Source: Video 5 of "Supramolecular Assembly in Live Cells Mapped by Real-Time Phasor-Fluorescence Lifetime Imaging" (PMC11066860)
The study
The authors made a fluorescent peptide, 1·TAT, carrying a TAT sequence for uptake into cells. Hydrogen peroxide converts it to a form designed to self-assemble into nanofibers. They follow its state by fluorescence lifetime imaging with phasor analysis, which separates photons by lifetime rather than brightness.

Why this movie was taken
It follows live MDA-MB-231 human breast cancer cells after adding 1·TAT (25 µM in the matching figure; not stated for the movie). Only the peptide's naphthyl diimide dye is imaged. Colour reports lifetime: in the paper's cell-free calibration, red is long lifetime (free molecules) and blue is short lifetime (assembled fibers). Green is not defined in the text; it is probably intermediate lifetimes. Single panel; the printed clock (h:min:s) runs from 0 to about 4 h 7 min. Scale bar length is not stated for the movie (20 µm in the matching figure).

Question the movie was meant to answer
Where is the peptide relative to the cells over time, and does its lifetime change, when and where?

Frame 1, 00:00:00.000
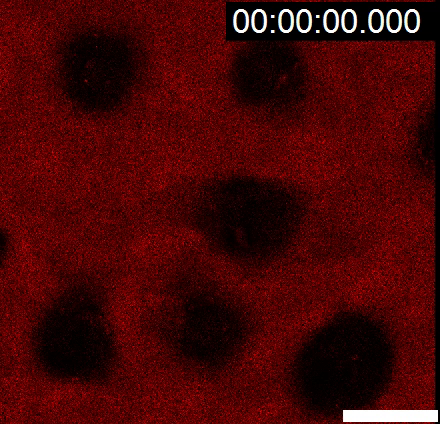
These MDA-MB-231 cells have just met 1·TAT, and the peptide is still almost entirely outside them. It fills the medium evenly, with the long lifetime that marks free molecules in the cell-free calibration, while the cell bodies stand out as dark gaps because only the peptide's dye is imaged. The plasma membrane is therefore still keeping out most of the peptide, and nothing shows the short lifetime expected of fibers.

In other work, the positively charged TAT sequence binds negatively charged proteoglycans on the cell surface and enters mainly by endocytosis, or at higher doses by crossing the membrane directly. Breast cancer cells such as these often produce raised hydrogen peroxide, so peptide that gets inside could be converted to its assembling form and concentrate enough to build nanofibers. Packing the dyes together would then shorten their lifetime. The experiment asks whether entry and assembly happen, and in which compartment.

A few cells already contain faint specks or small loop-like structures, also long in lifetime. These are probably first endocytic uptake or medium caught in membrane folds, though weak autofluorescence is possible. The cells' blurred, rounded margins probably reflect sloping edges in the optical section, with medium above or below.

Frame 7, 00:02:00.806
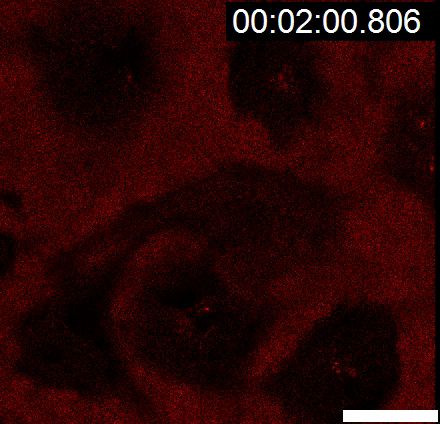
The peptide is still mostly outside the cells two minutes in, and all detectable signal keeps the long lifetime of free molecules, so nothing here indicates assembly. The cells now show wide, angular outlines with thin extensions in place of rounded gaps. Adherent cells rarely spread this far, all together, in two minutes, so the optical section has probably moved closer to their attached bases. That supports the earlier reading of the blurred margins as sloping cell edges.

Several cells now hold small clusters of brighter specks well inside their borders, some beside a darker area that may be the nucleus. They fit TAT-bound peptide gathered into early endosomes, which can form within minutes in other cells. However, the focus change could also have revealed vesicles, or autofluorescent granules, that were already there, so the increase cannot yet be credited to uptake. For the same reason, the dimmer medium is not evidence that the cells have depleted the peptide.

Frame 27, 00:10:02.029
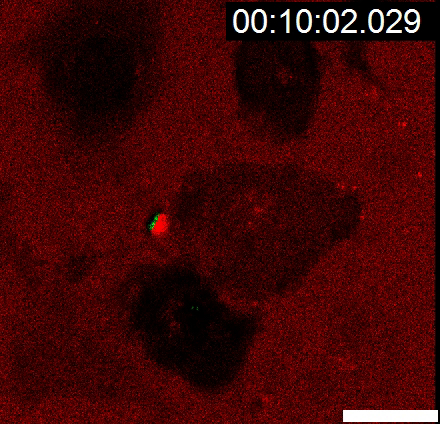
Peptide is now flooding several cells, and it is also concentrating at one site beside the broad, flat cell. The flat cell's interior rises from about three quarters of the medium's signal at 2 min to roughly medium level by 4–8 min. The lower-right and right-edge cells go from about half to well above it, near 1.4 and 1.3 times at 10 min. Focus drift alone would hardly make a cell outshine its surroundings, and the matched brightfield view (the paper's Video 2) shows these cells still attached, their contents coarsening. Their membranes have probably become leaky, and TAT may then bind anionic molecules inside. Lifetime stays long there. The dark cell below the flat one and the upper-left cell still exclude peptide.

A bright body arises at the flat cell's edge by six minutes and grows through ten, mostly with the free-molecule lifetime; by eight minutes one flank shows what is probably an intermediate lifetime. In brightfield it is a small granular clump at the cell's tip, so TAT may be loading onto membrane debris or a damaged bleb and crowding the dye, though a settling aggregate is possible. The sharp split could come from movement during the scan, so this is not yet evidence of fibers.

The dark cell gains a few similar specks deep inside from eight minutes, too few photons to assign. Focus is also shifting, so vesicle counts cannot measure uptake.

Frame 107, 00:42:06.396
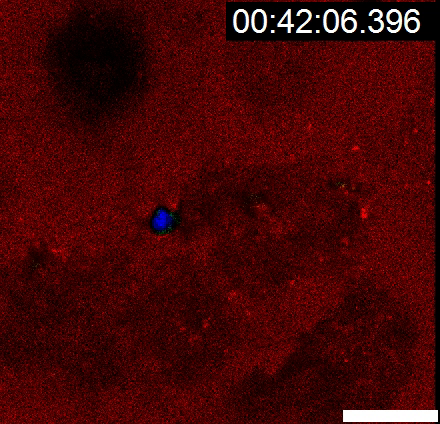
The peptide gathered beside the flat cell has switched to the short lifetime of assembled fibers. The change crosses the clump in order: by 16 minutes its outer flank is short, with intermediate and then long lifetime nearer the cell, and by 26 minutes it is short except for an intermediate rim, which lasts to 42 minutes. That weakens my earlier suggestion of a scan-motion artifact. Oxidation and crowding probably let assembly spread from one side, though dye stacking or detector pile-up could also shorten the lifetime.

The flooded lower-right and right-edge cells peak near 1.4–1.6 times the medium at 12–16 minutes and fall below it by 20–24, probably as the bound load leaks away. The upper right cell fills to near medium level by 20 minutes. The dark cell below the flat one goes from about a tenth to two thirds of it between 36 and 42, and in the matched brightfield view it stays in place, so a failing membrane is likelier than detachment.

The flat cell's nucleus, round and granular in that view, collects long-lived peptide until 36 minutes. At 38 this displayed signal collapses and a little intermediate signal appears, yet the matched intensity image is about as bright as before. Most of those photons have probably moved to lifetimes the display leaves out. The upper-left cell stays dark.

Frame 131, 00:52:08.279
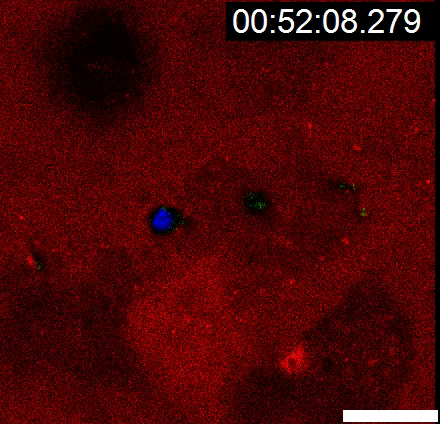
A cell just below the assembled body, the dark one that began filling at 38 minutes, is now loading free peptide until it outshines the medium. Its interior rises from about two thirds of the surroundings at 42 minutes to about 1.2–1.4 times by 48–52. The matched brightfield view shows it attached and turning granular, so focus drift or detachment would not explain the rise. The peptide has probably crossed the membrane directly or through damage, then been held inside by membrane voltage or by TAT binding to RNA and other anionic molecules. No dark nucleus remains, so it may have entered the nucleus too. Its lifetime stays long, so entry has not yet brought detectable assembly.

A ring-like patch, also long in lifetime, brightens from about 48 minutes beside the lower-right cell. In brightfield it is a granular clump next to that cell, perhaps shed membrane or a damaged bleb concentrating TAT. The cell itself holds about 0.6–0.7 of medium signal. It was flooded earlier and is dimmer than the medium, but not a cell that excludes peptide; only the upper-left cell here still does.

The first body keeps its short lifetime without clear growth in area. The intermediate signal inside the flat cell lies over its nucleus and flickers, and its far-margin specks switch between long and intermediate, so conversion there remains tentative.

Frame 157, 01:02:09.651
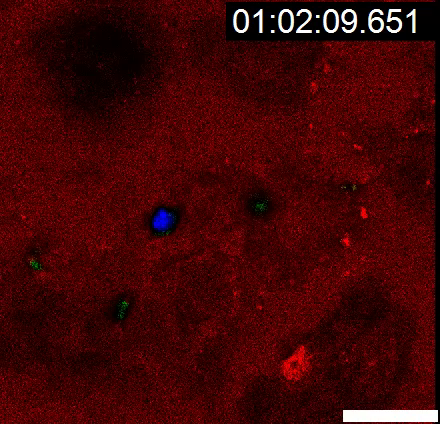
The cell that had loaded free peptide has lost its excess. Its interior peaks near 1.6 times the medium at 54–56 minutes, then falls to about 0.95 at 60 and 0.75 at 62, still long in lifetime. Dye intensity in the matched view falls with it, so this is a real loss. The same view shows the cell still attached, with a clear bleb ballooning from its side from 60 minutes. That fits swelling and membrane failure that let peptide and its binding partners out, and makes lifting out of the section unlikely. In oncosis, sodium influx and swelling lead to blebbing and membrane rupture (PMC3513597), but the death pathway is not measured here. My suggestion that RNA binding or membrane voltage held the peptide fits only as a brief retention.

A compact intermediate-lifetime spot appears near that cell's outer margin at 62 minutes. It overlies a granular clump visible in brightfield since the forties that already carried dye, so peptide collected there before its lifetime changed. The ring-like patch keeps brightening at long lifetime, suggesting continued binding of unassembled peptide. Some of the flat cell's far-margin specks are bright and long-lived, others mixed, which argues against stable conversion there, while the first body stays short-lived.

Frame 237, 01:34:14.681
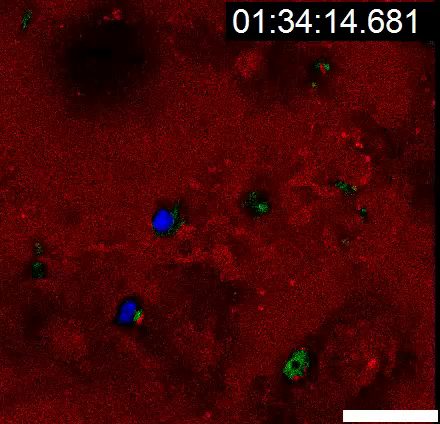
Assembly now looks like a repeated process rather than a single event, with peptide first collecting free and then shifting lifetime in place. The ring-like patch stays long-lived until 70 minutes, shows a passing intermediate edge at 72, is half converted at 82, swings between half and nearly whole through 90, and is almost wholly intermediate by 94. Its displayed signal drops as it converts, but the matched intensity image does not dim. The missing photons therefore most likely have lifetimes outside the displayed classes, rather than being lost to quenching. The compact spot becomes mostly short-lived by 72–74, a second fiber-like body, and later gains a flank still partly long-lived.

The flat cell's nucleus follows a similar order. It lost its long-lived signal earlier, and its intermediate signal, patchy until now, is large in most frames from 78 minutes. Rounded areas in the upper and lower-right cells brighten at long lifetime and lie over their nuclei in the matched brightfield view, so free peptide is probably binding there.

My argument against stable conversion at the flat cell's far margin was premature: specks there are mostly intermediate after 64–72 minutes, although they still revert at times. The previously loaded cell stays below medium level. A sharply bounded dark zone lies over it and its bleb, which fits a bleb that lets in little peptide.

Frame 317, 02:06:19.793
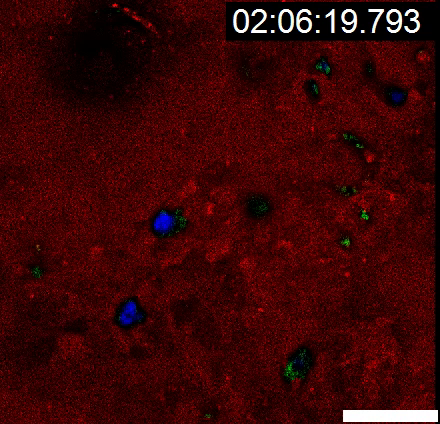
Peptide keeps converting at sites that first collected it free, and nuclei are among them, while most peptide in the medium stays long-lived. The rounded area in the upper cell coincides with its nucleus in the matched brightfield view. Its long-lived signal fades after about 1 h 32 min, and faint intermediate signal replaces it by 1 h 46–50 min while dye intensity there rises. That makes a nucleus likelier than a bleb or vesicle. The lower-right nucleus is still filling at long lifetime, to about 1.2–1.3 times the medium.

What changes lifetime there is unsettled. Fibers are possible, but other naphthalene diimide–amino acid conjugates bind DNA and RNA, which strongly quenches them (PMC7445415).

The former ring shows a dim short-lived centre clearly at 1 h 52 min and on and off afterwards. The second fiber-like body loses its long-lived flank by 1 h 44–50 min and is almost wholly short-lived by 2 h 06 min. Near the upper cell, one site already intermediate shows a short-lived core in some frames from 1 h 48 min, and its neighbour swings between long and intermediate.

A dim short-lived body there changes position between frames. In brightfield it is a blurred patch over open space, so it is probably drifting aggregate rather than new intracellular fibers. The upper-left cell still excludes most peptide, with long-lived specks along its margin.

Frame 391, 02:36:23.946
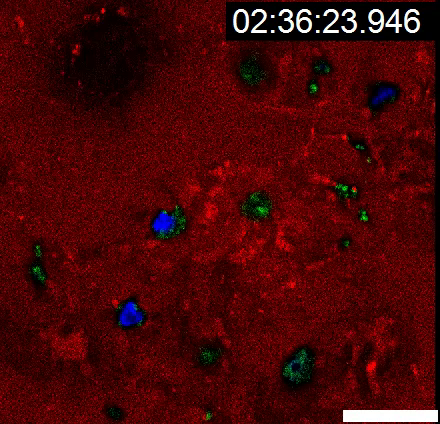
Peptide is building up in the nuclei of the permeable cells. The rounded bodies among the cells overlie condensed, granular nuclei in the matched brightfield view: the central one belongs to the flat cell, the upper one to the upper cell, and the one left of the former ring to the cell that filled and emptied near 1 h. Dye intensity rises at all three while the medium stays constant, so focus does not explain the build-up.

The central nucleus, intermediate for over an hour, is fuller from 2 h 10 min, and the upper one fills in by 2 h 18–20 min. The lower cell's nucleus is a dark patch at 2 h 10–16 min and gains intermediate signal in most frames after. Its dye intensity roughly doubles meanwhile, so the patch is probably peptide with lifetimes outside the displayed classes, not exclusion. The central and upper nuclei carried long-lived peptide first, so they fit the sequence I proposed. DNA or RNA binding could shorten the lifetime as well as fibers.

The former ring's short-lived centre enlarges at 2 h 10–14 min and then varies, so assembly there is not a simple one-way advance. A speck at the left margin turns intermediate by 2 h 08 min but reverts at times.

Both fiber-like bodies remain short-lived. The upper-right body keeps shifting and nearly vanishes at 2 h 20 min, favouring a mobile aggregate. The upper-left cell still excludes peptide.

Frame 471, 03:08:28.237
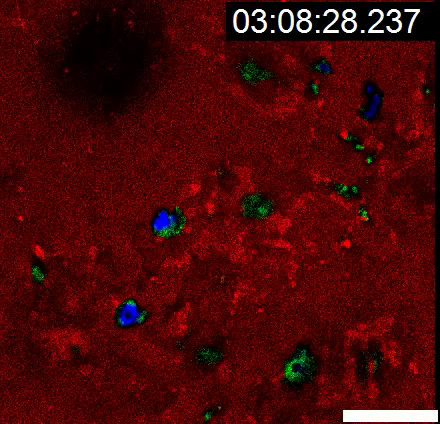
Peptide is still accumulating in the nuclei of permeable cells, and a further nucleus is starting to convert. The long-lived patch beside the former ring lies over the lower-right cell's nucleus in the matched brightfield view. It shows intermediate signal at 2 h 42 and 2 h 52 min, loses it at 2 h 56 min, and regains it from 3 h in a darker surround. That fits free peptide collecting first and then changing state, through packing after oxidation or through binding to DNA or RNA.

The nuclear deposits fade together at 2 h 56 min and return by 2 h 58–3 h 02 min. Medium and fiber-like bodies dim in the same frame, so this is a dip in signal across the field, from focus or illumination, and not disassembly. The build-up since 2 h 10 min is real, because dye intensity in the nuclei goes on rising while the medium's does not.

Both fiber-like bodies stay short-lived, while the former ring remains chiefly intermediate around a variable short-lived centre. One right-hand speck is long-lived again in the last frame, probably a mixed or refilled deposit. The upper-right body keeps changing position and orientation, consistent with a loose aggregate. The upper-left cell still excludes most peptide.

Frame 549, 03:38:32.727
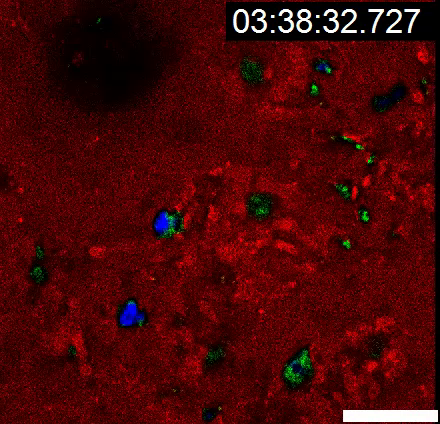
Peptide conversion continues in the nuclei, while small deposits swing between lifetime classes. In the lower-left cell, long-lived peptide overlying the nucleus gains clear intermediate signal at 3 h 32 min, then keeps only a little, so that nucleus may be the next to change. The lower-right cell's nucleus is intermediate in part through most frames to 3 h 28 min, then intermittently.

The small body near the lower edge is intermediate in most frames but mostly short-lived at 3 h 20, 3 h 24, 3 h 34 and 3 h 38 min, returning within two minutes each time. Such fast reversals do not fit progressive packing. A mixed deposit near the boundary between two lifetime classes, or one moving through the section, fits better.

The right-hand speck that had looked long-lived again is mixed or intermediate within minutes. My refilled-vesicle explanation is therefore weaker; partly assembled peptide beside free peptide fits better.

Both fiber-like bodies remain largely short-lived, and the former ring's short-lived centre grows and shrinks without a lasting advance. The upper-right body keeps turning and shifting, again suggesting a loose aggregate. Long-lived patches among the cells change shape between frames, perhaps peptide on cell remains. The upper-left cell still excludes most peptide; one margin speck is clearly intermediate only in the last frame, so conversion there is tentative.

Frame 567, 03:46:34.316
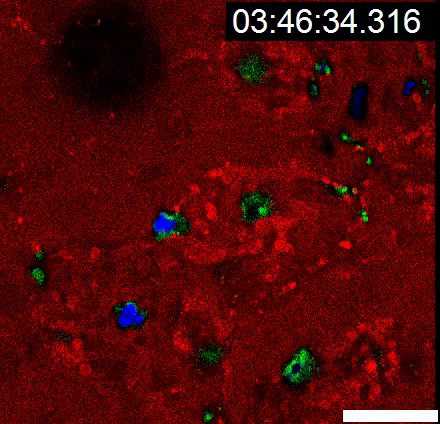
Peptide conversion is not advancing steadily in the small deposits. The lower-edge body is intermediate again by 3 h 40 min and stays so, which again favours a mixed deposit over tighter packing. The right-hand speck shifts from intermediate through mixed to long-lived over eight minutes, probably as assembled material moves out of the optical section beside free peptide, though real disassembly or refilling cannot be excluded. The upper-left cell's intermediate margin speck also fails to persist, and that cell still excludes most peptide.

The two-lobed aggregate near the upper-right cells may have split. Its larger part shifts and turns, while a compact short-lived body appears nearby from 3 h 42 min and persists, although it could have drifted in separately.

The central rounded body, the flat cell's nucleus, now has a darker interior and a brighter intermediate deposit on one flank, so peptide is unevenly distributed in it. The darker part need not be empty: in the matched intensity view dye in this nucleus is still rising, and photons outside the displayed lifetime classes would look dark. Both fiber-like bodies hold their short lifetime.

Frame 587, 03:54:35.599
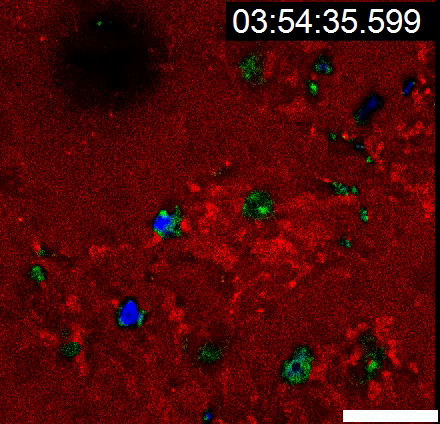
Peptide is converting again over the lower-right cell's nucleus, more extensively than before. This is the site that has shown intermediate signal on and off since 2 h 42 min. Intermediate signal returns there by 3 h 48 min and grows to 3 h 54 min, with long-lived peptide still alongside. This fits free peptide accumulating in a nucleus and then packing, probably after oxidation, or binding nucleic acid; a deposit moving into the optical section could look the same in single frames.

Elsewhere the converted deposits persist. The former ring loses its short-lived centre at 3 h 50 min, just as intermediate signal over the lower cell's nucleus nearly vanishes, and both return two minutes later. Dye intensity barely falls, so photons crossing a lifetime-class boundary, or a small focus shift, explain this better than disassembly. The lower-edge body and right-hand speck still alternate between lifetimes, suggesting mixed deposits.

The dark interior of the flat cell's nucleus fills by 3 h 48 min and its displayed outline keeps changing, although the nucleus itself is unchanged in the matched brightfield view. The upper-right aggregate bends and turns, the fiber-like bodies stay largely short-lived, and the upper-left cell still excludes most peptide.

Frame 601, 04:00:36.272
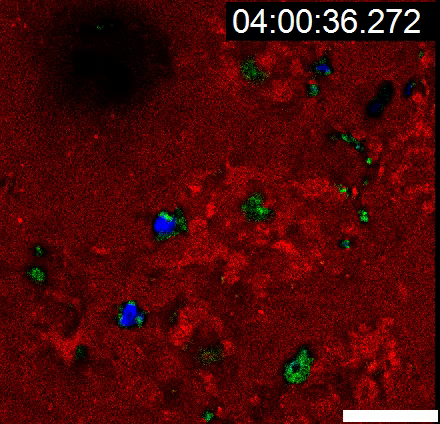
Assembly is holding in the established bodies, but the intermediate signal over the lower-right cell's nucleus lapses. It shrinks by 3 h 56 min and is gone at 3 h 58 and 4 h 00 min, leaving only long-lived patches, which by 4 h 00 min are brighter and larger than before. Peptide is therefore still present there, and what changes is the lifetime class the display assigns to it. The flat, upper and lower cells' nuclear deposits also dim at 3 h 58 min and recover only partly. Dye intensity falls across these bodies and slightly in the medium, which points to focus or illumination, not disassembly.

Along the right-hand cells, intermediate specks form the same curved chain seen for the past half hour, clearer in some frames. In the matched brightfield view they sit on fixed beads along the flat cell's margin and its retraction fibres, so peptide is collecting on membrane remnants left outside the cell body; a tilted aggregate is unlikely. The upper-right aggregate turns and now looks two-lobed, so it may not have split earlier. Both fiber-like bodies stay largely short-lived, and the upper-left cell still excludes most peptide.

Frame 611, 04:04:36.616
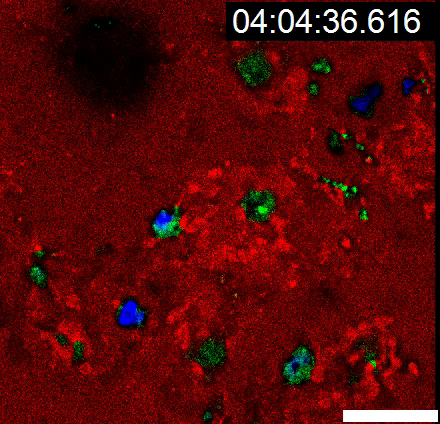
Peptide is still accumulating in the nuclei and clumps, although frame-to-frame changes are mostly fluctuation in the recorded signal. The nuclear deposits of the flat, upper and lower cells all become fuller and rounder by 4 h 04 min, while the former ring regains its short-lived centre. The medium and the fiber-like bodies brighten in the same frame, so part of this joint rise is focus or illumination. The slower trend is not: nuclear dye intensity is well above its level an hour ago, while the medium's has changed little.

The upper-right aggregate nearly fades at 4 h 02 min and then reappears brighter, displaced and clearly short-lived, as a drifting body would. The fiber-like body nearest the flat cell's nucleus shows a smaller short-lived core grading into intermediate lifetime; the other is little changed. A tilted or moving mixed deposit is likelier than fibers dissolving, since its dye has not been lost. The right-hand speck becomes long-lived again, and the curved chain shows gaps, which fits patchy peptide on the flat cell's retraction remnants.

Intermediate signal returns over the lower-right cell's nucleus and strengthens over the lower-left cell's, so conversion in nuclei continues but remains intermittent. The upper-left cell still excludes most peptide.

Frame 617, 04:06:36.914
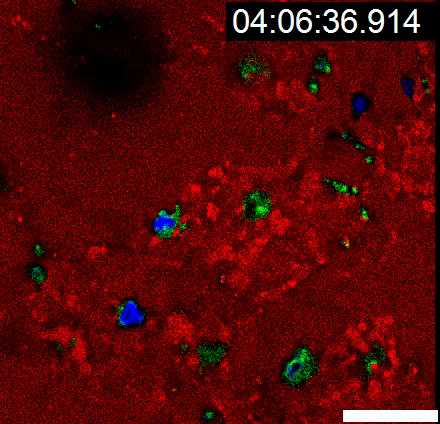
Over these last two minutes the peptide shows little new conversion, and the movie ends with free and assembled-type states side by side. The fiber-like body nearest the flat cell's nucleus regains a better-defined short-lived core with an intermediate rim, supporting a tilted or moving mixed deposit over dissolving fibers; the other holds its short lifetime. The former ring's short-lived centre shrinks again. The upper cell's nuclear deposit loses much of its displayed outline although its dye intensity barely changes, so its photons have probably crossed a lifetime-class boundary. The upper-right aggregate is now compact, so its two lobes were probably a matter of orientation.

Intermediate signal over the lower-right cell's nucleus persists and spreads around long-lived peptide, strengthening that site. Within the flat cell, long-lived patches line up near its lower margin; its interior now exceeds the medium, fitting unassembled peptide bound to the remains of a permeable cell.

After four hours, short lifetimes remain confined to compact clumps beside cells and a few specks, together with drifting aggregate, while intermediate lifetimes also mark nuclei. Whether the clumps lie inside membrane is unresolved. Most peptide in the medium stays free, and the upper-left cell still largely excludes it.

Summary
1·TAT starts as free peptide outside the MDA-MB-231 cells, which exclude it (0 min). Most cells in this field then become permeable in turn. The flat, lower-right and right-edge cells fill by 4–10 min, and the last two reach about 1.4–1.6 times the medium at 12–16 min before dropping below it by 20–24. The upper cell fills by 20 min. A lower cell fills at 38–44 min, peaks near 1.6 times the medium at 54–56, and loses the excess by 60–62. Lifetime stays long throughout these fillings.

Lifetime shortens only at discrete places. A clump at the flat cell's tip collects peptide at 6–10 min, becomes short-lived on one flank by 16 min and nearly throughout by 26. A second clump is mostly short-lived by 72–74 min. A ring-like clump turns intermediate between 72 and 94 min and shows a variable short-lived centre from about 1 h 52 min. Rounded deposits also turn intermediate: the flat cell's from 38 min, the upper cell's by 1 h 46 min, the lower cell's by about 2 h 16 min, the lower-right one intermittently from 2 h 42 min and the lower-left one from 3 h 32 min. In the matched brightfield view (the paper's Video 2) these overlie nuclei. Peptide keeps accumulating there to 4 h 07 min, while free peptide fills the medium and the upper-left cell excludes it.

Membrane damage, TAT binding to nucleic acids, and oxidation with crowding could produce this sequence. The movie measures neither peroxide nor fiber structure.

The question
The movie answers this in part. Peptide begins outside the cells (0 min), enters several of them at long lifetime (4–20 and 38–56 min), and later shortens its lifetime locally, never throughout the medium. The frames at 26 min, 1 h 34 min, 2 h 36 min and 4 h 07 min show the change confined to clumps, margin specks, nuclei and a drifting aggregate.

Entry is well supported where cells outshine the medium, because the matched view shows them attached and carrying dye. The strongest short-lifetime signal lies in clumps beside cells, and nuclei reach mainly intermediate lifetime. Whether the clumps are enclosed by membrane is unresolved. Short lifetime fits fibers but does not prove them, and binding to DNA or RNA is an alternative in nuclei, since other naphthalene diimide–amino acid conjugates bind both and are quenched (PMC7445415). The paper reports a cell-lysate control against nonspecific lifetime shifts, but intact nuclei may differ.

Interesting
1. Cells fill, overshoot and empty. Three cells outshine the medium and then fall below it, at 8–24 min and 48–62 min. Dye intensity falls too, so the loss is real. In the lower cell a clear bleb balloons as it empties (60–72 min, brightfield). Membrane failure followed by loss of peptide with its binding partners could explain this. Confidence is high for filling and loss, moderate for the cause. An impermeant death dye, a leakable cytosolic protein and voltage or calcium reporters would test it.

2. Nuclei are sinks for the peptide. In the flat, upper and lower-right cells, the nucleus first gains long-lived peptide, then that signal fades and intermediate signal appears, while total dye intensity holds or rises. Confidence is high for location, low for whether this is assembly or nucleic-acid binding. A non-oxidizable peptide, nuclease treatment, a DNA stain and lifetime measurement on isolated nuclei would separate these.

3. Dark halos are not empty and need not be quenched. The converting ring and nuclei lose displayed signal without losing dye intensity, so their photons probably lie outside the displayed lifetime classes. Frame-to-frame flicker often follows dips in signal across the field (such as 2 h 56 min). Confidence is high. The unthresholded phasor data would test it.

4. Conversion starts locally in existing deposits. The first clump converts from its outer flank, and the ring wavers before it converts. This could be seeded assembly. Confidence is moderate for the sequence, low for the mechanism. Catalase, a peroxide reporter and correlative electron microscopy would test it.

